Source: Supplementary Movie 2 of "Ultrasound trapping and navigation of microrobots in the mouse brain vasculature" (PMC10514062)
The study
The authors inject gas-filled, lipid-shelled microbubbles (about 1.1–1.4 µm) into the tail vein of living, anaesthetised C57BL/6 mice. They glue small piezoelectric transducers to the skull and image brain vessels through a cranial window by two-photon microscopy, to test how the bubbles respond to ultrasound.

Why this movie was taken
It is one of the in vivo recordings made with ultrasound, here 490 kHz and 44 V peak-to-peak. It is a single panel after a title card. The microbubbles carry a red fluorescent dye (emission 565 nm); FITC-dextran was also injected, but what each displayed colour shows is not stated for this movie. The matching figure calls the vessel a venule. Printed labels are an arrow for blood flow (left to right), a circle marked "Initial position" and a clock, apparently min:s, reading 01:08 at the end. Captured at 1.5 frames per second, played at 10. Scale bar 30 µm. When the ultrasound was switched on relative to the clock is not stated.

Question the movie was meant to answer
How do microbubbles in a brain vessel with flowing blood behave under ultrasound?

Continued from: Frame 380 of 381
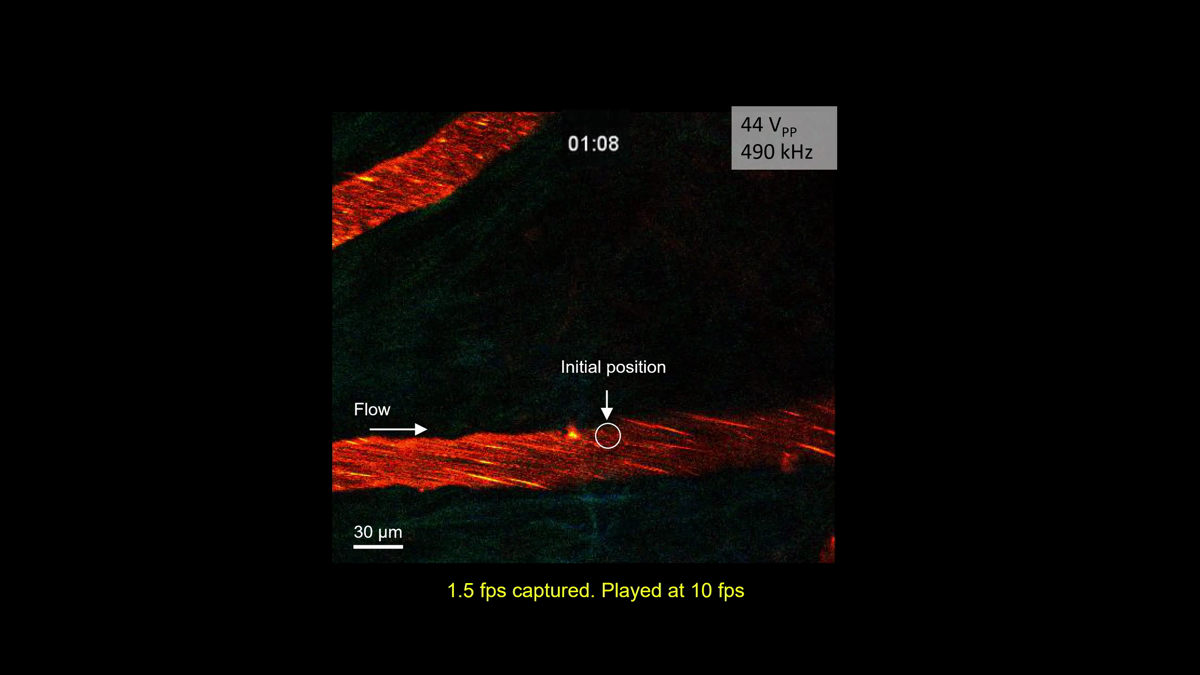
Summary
The venule drains blood past its endothelial wall, where flow is slowest and drag on a small body lowest. A compact bright body, presented as a microbubble cluster, held its place at this wall for about eight seconds while the blood around it was continually replaced. It then crept upstream for the rest of the recording without any clear reversal. It was about 4 µm from its start at 00:18, 6 µm at 00:26, 8.5 µm at 00:29, 10 µm at 00:36, 12 µm at 00:45, 14 µm at 00:51, 18 µm at 01:00 and 20 µm at 01:08. The average was near 0.3 µm/s, with a burst approaching 1 µm/s around 00:27 and a sustained 0.4-0.5 µm/s after 00:51. An irregular signal near the opposite wall moved no more than about a micrometre, so tissue drift does not explain the travel. The body first drew in from a stretched to a rounded shape, then brightened, mostly between 00:30 and 00:38. From about 00:25 a dark gap and a faint leading spot could be seen just upstream, and both travelled with it. No capture of passing bubbles was resolved.

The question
The movie answers this partly. It shows that a bright body can stay at a venule wall and move about 20 µm against blood flow. Frame 114 shows it centred in the starting circle, 158 in its upstream half, 194 across its edge, 277 clearly outside and 380 furthest upstream. The movement is convincing; its cause is not settled. Acoustic force pushing a bubble cluster along the endothelium is the explanation the experiment was built to test, and the movement is compatible with it. But no sound-off period is identified, the body was already at the wall at the start, and bubble dye is not separated from blood signal. A leukocyte crawling upstream is a serious alternative: the whole travelling structure is about 12 µm long and includes a dye-excluding part, and neutrophils under flow in culture do crawl upstream (PMC10503216). Cluster assembly was not seen, and most bright particles passed without being retained.

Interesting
1. The bright core, dark gap and leading spot advance in turn. From about 00:33 to 00:48 the front gains on the core and the gap widens to about 6.5 µm; afterward the core catches up and the gap shrinks to about 3.5 µm. This resembles a crawling cell with bright material at its rear, though two linked clusters could behave similarly. The co-movement is well supported; the identity is a guess. A leukocyte label, with sound switched off and on, would test it.

2. The irregular signal near the opposite wall does not travel in the same vessel. It could be a fixed wall feature, an adherent cell or a bubble cluster in a different part of the sound field. Its immobility is well supported; its identity is unknown. Leukocyte and platelet labels, with the voltage varied, would separate these.

3. The body brightens after about 00:30, just after its fastest advance. Bubble capture or tighter packing could do this, but the vessel itself is brighter upstream, so better focus is equally possible; confidence is low. Fast volumetric imaging with a separate bubble channel could count bubbles and relate cluster size to speed.

